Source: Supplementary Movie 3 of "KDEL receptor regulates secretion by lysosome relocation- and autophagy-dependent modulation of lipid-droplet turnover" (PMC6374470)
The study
The authors work in cultured human cell lines and ask how protein traffic through the Golgi, lysosome position, autophagy and lipid droplets are related. One protein they test is p62/SQSTM1, an autophagy cargo receptor, in versions altered at serine 182.

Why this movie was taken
It is one of a set comparing p62 versions. Live H4 cells transiently express p62/SQSTM1-S182A tagged with mCherry (serine replaced by alanine, so this site cannot be phosphorylated). Lipid droplets are stained with BODIPY 493/503. Confocal time-lapse at 37°C in regular phenol red-free medium. Colours are not stated for this file; most likely green is lipid droplets and magenta is p62-S182A. A large view is on the left, with two magnified views stacked on the right; which regions they show is not stated. The printed clock runs from 00:00 to 09:30, apparently min:s, over 115 frames, so about 5 s per frame. No scale is given.

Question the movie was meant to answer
How do p62-S182A puncta and lipid droplets behave relative to each other over time, in contact and in movement?

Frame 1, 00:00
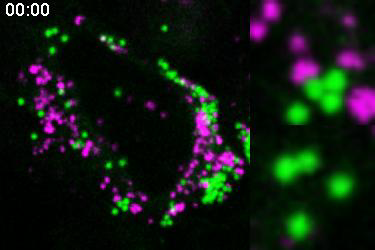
This H4 cell stores neutral lipid in droplets, each an oil core wrapped in a phospholipid monolayer, and BODIPY 493/503 partitions into that core. It also expresses mCherry-tagged p62, a receptor that self-assembles through its PB1 domain and links ubiquitinated cargo to LC3 on forming autophagosomes. In other work, droplets are consumed by cytosolic lipases or by autophagy, and both droplets and autophagic organelles travel on microtubules. The S182A version cannot be phosphorylated at residue 182, so the movie probes how p62 lacking this modification meets and moves with droplets. Endogenous p62 is probably still present.

At the start, p62-S182A is concentrated in discrete puncta with little diffuse signal. These could be p62 bodies or autophagic or lysosomal compartments, since mCherry survives acid. Puncta and droplets crowd the cytoplasm around a mostly empty oval, probably the nucleus, and are densest along one flank. The two populations mix but remain largely distinct: in the upper magnified view one punctum abuts a tight droplet cluster while others sit close by, whereas droplets in the lower view have almost no p62 beside them. The few overlapping spots could be contacts or unresolved neighbours, so only persistence or shared movement can show attachment.

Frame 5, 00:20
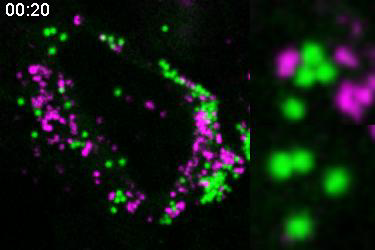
P62-S182A structures are more mobile over these 20 s than the lipid droplets, but one pairing stays together. In the upper magnified view, which appears to show the cluster at the lower left edge of the cell, three droplets remain packed as a unit with the same p62 punctum beside them. Most of their movement comes in the last 5 s, when the trio shifts and turns and the punctum ends up along its flank, perhaps no longer quite touching. Staying close through this step favours a loose tether or a shared local environment, such as a cytoskeletal pocket, over rigid attachment. The nearby single droplet falls behind, so the trio is not simply drifting with the cytoplasm.

Smaller p62 puncta leave this area without carrying droplets, probably by microtubule transport, and the larger neighbouring p62 body resolves into lobes, as a cluster of several compartments would. The droplets in the lower view barely move, with faint p62 signal still beside one.

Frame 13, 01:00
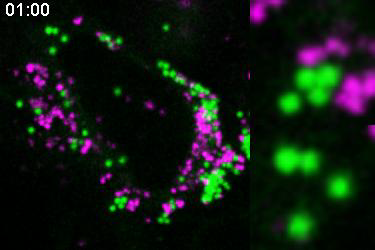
The p62-S182A punctum and the droplet trio stay together for another 40 s and now turn together, which strengthens the case for a tether. As the three droplets rotate as a packed unit, the punctum swings from their side to their top, in the same sense and beside the same part of the trio. Most of the turn occurs in the first 15 s, followed by slower drift. By 01:00 the punctum is elongated against the droplets and near a second p62 structure, so the possible separation noted earlier did not last. A shared cytoskeletal pocket could still rotate them together.

The trio also moves toward the single droplet and the multilobed p62 body, while another p62 pair travels into this neighbourhood without droplets. The cluster is probably gathering, though crowding alone is not binding.

In the lower view, faint p62 signal moves off its droplet while the droplets shift little, suggesting a passing encounter. No droplet visibly shrinks, so there is no sign of consumption yet.

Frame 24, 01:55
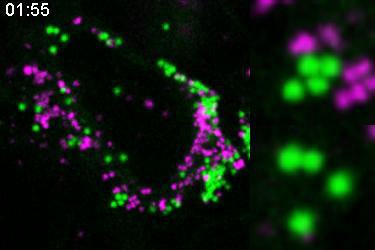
The droplet trio keeps its p62-S182A punctum for another 55 s, now nearly two minutes in all. The trio rocks one way and then back, and the punctum stays beside the same droplet throughout, which again favours a tether, though a shared cytoskeletal pocket remains possible. The punctum rounds up by about 01:30 as its p62 neighbour becomes more distinct, so its elongated shape at 01:00 probably reflected changing contacts within the p62 group rather than engulfment of a droplet.

The single droplet settles nearer the trio, but the multilobed p62 body repeatedly rearranges its lobes and ends with a small gap from the droplets. My earlier idea of a gathering cluster therefore holds for the droplets but not for this p62 body, which looks like a close neighbour.

In the lower view, faint p62 appears at the edge of one droplet, too briefly to call attachment. The magnified droplets keep their size, giving no sign of consumption.

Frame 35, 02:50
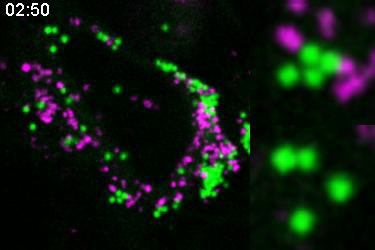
A second p62-S182A contact forms on the droplet trio. From about 02:15 one lobe of the multilobed p62 body reaches the trio's outermost droplet and stays against it through 02:50, overlapping its edge slightly at the end. The rest of the body keeps rearranging around that lobe, so one compartment in the group may hold on while others shift. This corrects my reading of that body as merely a close neighbour, although 35 s of contact does not yet prove attachment.

The original punctum draws slightly off its droplet at 02:05-02:10, leaving a thin gap, and is back against it by 02:15. It then shifts around the droplet's side while the trio turns slightly the other way. A contact that can open and close weakens the case for a fixed tether and favours a loose or sliding link, or simple confinement. Its p62 neighbour draws apart from it.

In the lower view, the faint p62 leaves its droplet, then comes close to the opposite side around 02:45, so these encounters are brief and repeated. The droplets barely move. No magnified droplet visibly shrinks, so contact still has no detectable effect on stored lipid.

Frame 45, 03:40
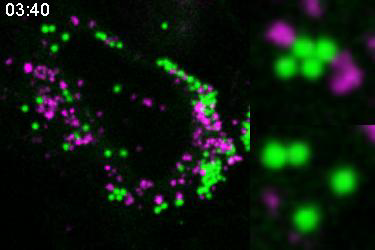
The second p62-S182A contact now looks sustained: the multilobed body stays at the trio's outermost droplet from about 02:15 to 03:40, roughly 85 s. Its lobes pack into a triangle, string out into a chain, then gather again, while its near end keeps touching the droplet. That fits several separate compartments or p62 bodies held loosely together, with the nearest one tethered or confined at the droplet. As the trio turns slightly, the contact slides from the droplet's side toward its underside, so the link is probably not rigid.

The original punctum holds less firmly. It slides over its droplet by 03:00, comes clear of it at 03:10 with a gap of more than half a droplet's width, and is back against its flank by 03:15. Such a quick return suggests confinement or a weak contact that re-forms. Its former p62 neighbour moves well away. The single droplet keeps its place next to the trio.

In the lower view, p62 overlaps the outer edge of the droplet pair at 02:55 and is gone 5 s later, a passing contact. Elsewhere faint p62 wanders without settling on a droplet, and the paired droplets rock without separating. Droplet size is unchanged, so prolonged contact still brings no visible lipid loss.

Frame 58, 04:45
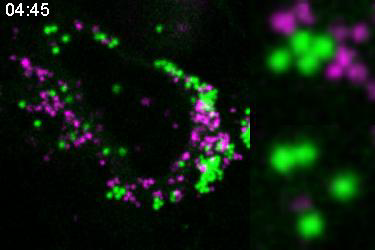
The multilobed p62-S182A body stays at the trio's outermost droplet for another 65 s, about two and a half minutes in all, yet rearranges continually. By 04:00 it opens from a compact triangle into distinct lobes, and around 04:25 a faint p62 strand briefly reaches toward another punctum nearby. By 04:45 three lobes and two adjacent puncta surround that side of the trio. This strengthens the view of several compartments or p62 bodies held loosely together, with one tethered or confined beside the droplet. The strand could be a passing compartment, so it does not show membrane fusion.

The original punctum also keeps its place by its droplet, and by 04:45 another punctum has come up beside it. The trio only shifts slightly, so its p62 neighbours are exchanging around a fairly stable droplet cluster.

In the lower view, faint p62 reaches the top of one droplet around 04:35 and is still close 10 s later. The droplet pair tilts and overlaps more, but two lobes remain, so fusion is not shown. There is still no clear loss of stored lipid.

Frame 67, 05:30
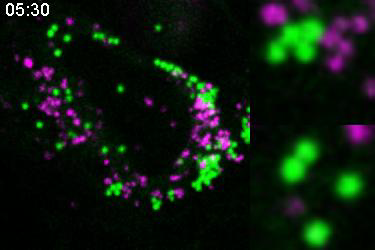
A p62-S182A compartment settles on a droplet of the lower view, the fullest overlap so far. At 05:10 p62 signal appears at the rim of the lower single droplet, and through 05:30 it lies over the droplet itself. This is a different compartment from the faint p62 that had been beside this droplet, which separates and stays nearby. It could be docked on the surface, partly enclosing the droplet, or merely lying above or below it. A brighter punctum enters at 05:00 without touching a droplet. The droplet pair swings steeply, mostly after 05:20, and its two lobes become more distinct, arguing against fusion.

At the trio, the multilobed p62 body lets go of the outermost droplet and then meets it again, so its contact is intermittent. A gap appears by 04:50, is clear from 05:00 to 05:15, and closes by 05:30, when one lobe overlaps the droplet's edge. Confinement in a shared pocket, or weak contact that re-forms, now fits better than a sustained tether. The original punctum stays near its own droplet, joins its neighbour into an elongated shape around 05:20 and separates again by 05:30. The single droplet closes up to the trio, making a group of four. No magnified droplet visibly shrinks.

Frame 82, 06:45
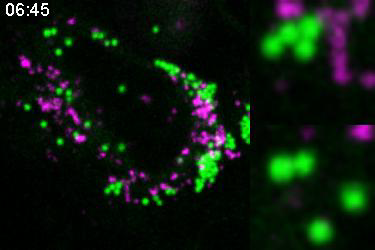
P62-S182A stays on the lower single droplet of the lower view until about 06:25, some 75 s after it arrived, and is off it by 06:30. The p62 spot follows the droplet's small shifts and changes place within its outline, while fainter p62 nearby stays separate. Following the droplet favours real contact over a compartment passing at another depth, although this p62 version can evidently let go again. The droplet keeps its BODIPY signal throughout the contact.

At the trio, the multilobed p62 body keeps making and breaking contact, then stretches away. Its lobes press against the nearest droplets between about 05:55 and 06:20, a gap opens by 06:30, and by 06:45 they form a nearly straight chain with only one end close to a droplet. The droplets do not follow, so any link here is too weak or brief to drag them. The straightness suggests compartments lined up along a microtubule, though a tubule would look similar. The original punctum slides gradually from the outer side toward the middle of the group, still touching it.

The droplet pair in the lower view swings back within 10 s with no detectable p62 touching it, so droplets can turn without a visible p62 partner. Its lobes blur together around 06:10 but are distinct again by 06:45, arguing against fusion. No magnified droplet clearly shrinks.

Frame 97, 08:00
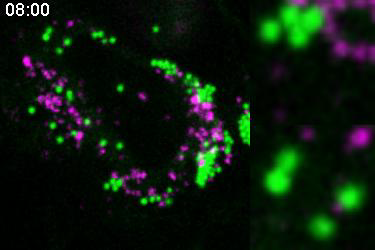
Faint p62-S182A visits two droplets in turn in the lower view. It approaches the lower droplet, which had carried p62 earlier, overlaps it from about 07:15 to 07:35, then overlaps the neighbouring droplet at 07:45-07:55 and sits beside it at 08:00. One small compartment could be sampling successive droplets, but separate puncta, or structures passing above or below, would look similar. Neither droplet is carried off.

The lower droplet loses BODIPY signal over this interval, ending about a quarter dimmer and somewhat smaller, while the other droplets nearby hold theirs. Loss of lipid is possible, but a droplet moving slightly out of the focal plane would also dim alone. The droplet pair swings back and then steeply upright between 07:20 and 07:50, still as two lobes.

In the upper view, the straight p62 chain collapses by 07:00, its lobes meet the droplets again around 07:10-07:20, and by 08:00 they spread into an open arc with one end at a droplet. Such quick remodelling favours separate compartments over a single tubule. The original punctum stays beside the droplet group, while one outer droplet draws slightly away, so the group of four is only loosely held.

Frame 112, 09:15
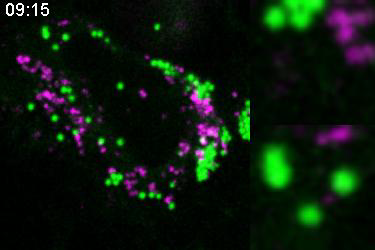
Faint p62-S182A now lingers between the two single droplets of the lower view instead of making another brief visit. It stays beside the upper one, overlapping it again around 08:35, stretches across the gap by 08:40-08:50, appears as two spots at 09:00, and is a small remnant between them at 09:15. It probably comprises more than one small compartment, held by weak contacts or confined in a shared pocket. The droplets shift only slightly, so it does not tow them. The lower droplet stays dimmer than before, with no further steady decline. The droplet pair keeps rocking with no lasting p62 partner.

In the upper view, the multilobed body pulls back from the droplets by about 08:20, splits into two groups between about 08:30 and 08:50, and nearly meets the droplets again by 09:15, continuing its intermittent contact. The original punctum slides to the outer side of the droplet group around 08:45 and then back over it, still touching.

At the lower cell edge, one droplet stays apart from its row with the same p62 punctum against it through this interval. The two shift together and the punctum moves around the droplet, so this is the best candidate here for a droplet and p62 moving as a pair, though joint drift could do the same.

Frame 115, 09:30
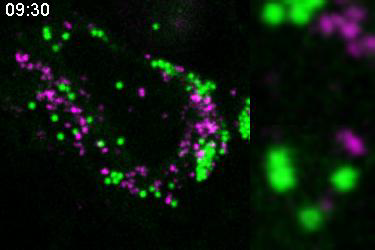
P62-S182A ends the movie as it has behaved throughout, staying close to droplets while its contacts shift. In the lower view, the faint p62 between the single droplets nearly vanishes at 09:20, then reappears nearer the lower droplet and touches its edge by 09:30. This could be one compartment moving across or a second one coming into focus. A brighter elongated punctum swings toward the upper droplet without touching it.

In the upper view, the two p62 groups rejoin and a lobe comes back almost to the droplets. The original punctum, near its group for over nine minutes, slips toward the outer droplet in the last 5 s, perhaps with a small gap. At the lower cell edge, the droplet pivots around its p62 neighbour, so that pairing is close but not rigid. Beside the probable nucleus, a droplet that already has one p62 punctum at its side is fully overlapped by a second p62 signal for the last 15 s.

Weak, re-forming contacts or shared confinement fit best. The lower droplet in the lower view remains dimmer than its neighbours, which could be lipid loss or a change of depth. Only comparison with other p62 versions could show what S182 contributes.

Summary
This H4 cell stores neutral lipid in BODIPY-labelled droplets while p62-S182A gathers in puncta, which could be p62 bodies, autophagosomes or lysosomes. Both crowd around the probable nucleus, intermixed but mostly distinct. At the lower left cell edge, three droplets stay packed for the whole movie and a fourth joins loosely. One p62 punctum stays near them for over nine minutes, sliding between droplets and briefly coming off, as at 02:10 and 03:10. A multilobed p62 body touches the group from about 02:15, separates at 04:50, returns by 05:30, lines up as a chain at 06:45, then collapses and regroups. At the upper left edge (lower magnified view), p62 lies over one droplet from 05:10 to 06:25 and again at 07:15–07:35, visits its neighbour at 07:45–07:55, and lingers between the two after 08:00. That first droplet loses about a quarter of its BODIPY signal after 06:45 while its neighbours do not. A droplet pair there swings repeatedly but keeps two lobes. Meanwhile the lower and right parts of the cell's organelle field shift upward. Total p62 signal falls by about 30%, probably bleaching, since the S182E movie fades similarly. The movie shows encounters, not demonstrated lipid consumption.

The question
The movie answers partly. p62-S182A puncta often come near droplets, and contacts last from seconds to minutes but break and re-form: the multilobed body touches by 02:50, is apart at 05:00–05:15 and stretched away at 06:45, and the punctum beside the group detaches at 03:10. Full overlap happens, as on the lower droplet for about 75 s, but is uncommon. Bright p62 coincides with about 6% of droplet centres, no more than expected when positions are shifted locally (6%). In the companion cells the figures are about 26–33% against 9% for wild-type p62 and 12–13% against 4% for S182E. That fits weaker association without S182 phosphorylation, but it is one field per version, without a common scale. p62 puncta are generally more mobile than droplets, and none clearly tows one; a p62–droplet pair at the lower edge shifting together from about 08:00 is the best candidate. Neighbours also share the cell's drift, so joint movement does not prove tethering. Resolution cannot separate binding from close packing.

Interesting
1. Droplets and p62 puncta along the lower edge and right flank move together toward the upper border from 00:00 to 09:30, by about two to four droplet diameters; the left side moves one to two, and the upper left edge less than one. This gradient rules out simple stage drift. The cell may be retracting its lower side or shifting its nucleus; the cause is not visible. Membrane and nuclear markers, with actomyosin inhibition, would test this.

2. The multilobed p62 body becomes a straight chain at 06:45 and regroups within about 15 s. Several compartments may be sharing a microtubule; a tubule is less likely. Confidence is moderate. Imaging LAMP1, LC3 and tubulin, with and without nocodazole, would distinguish these.

3. Two droplets overlapped by p62 become dimmer: the lower droplet of the lower magnified view, after 06:45, and one on the inner side of the right flank, overlapped on and off from about 04:00 and roughly half as bright by 06:00. p62-linked lipid loss is possible, but a move out of the focal plane is at least as likely. Confidence is low. Z-stacks with LC3 and LAMP1, and lysosomal inhibition, would test this.

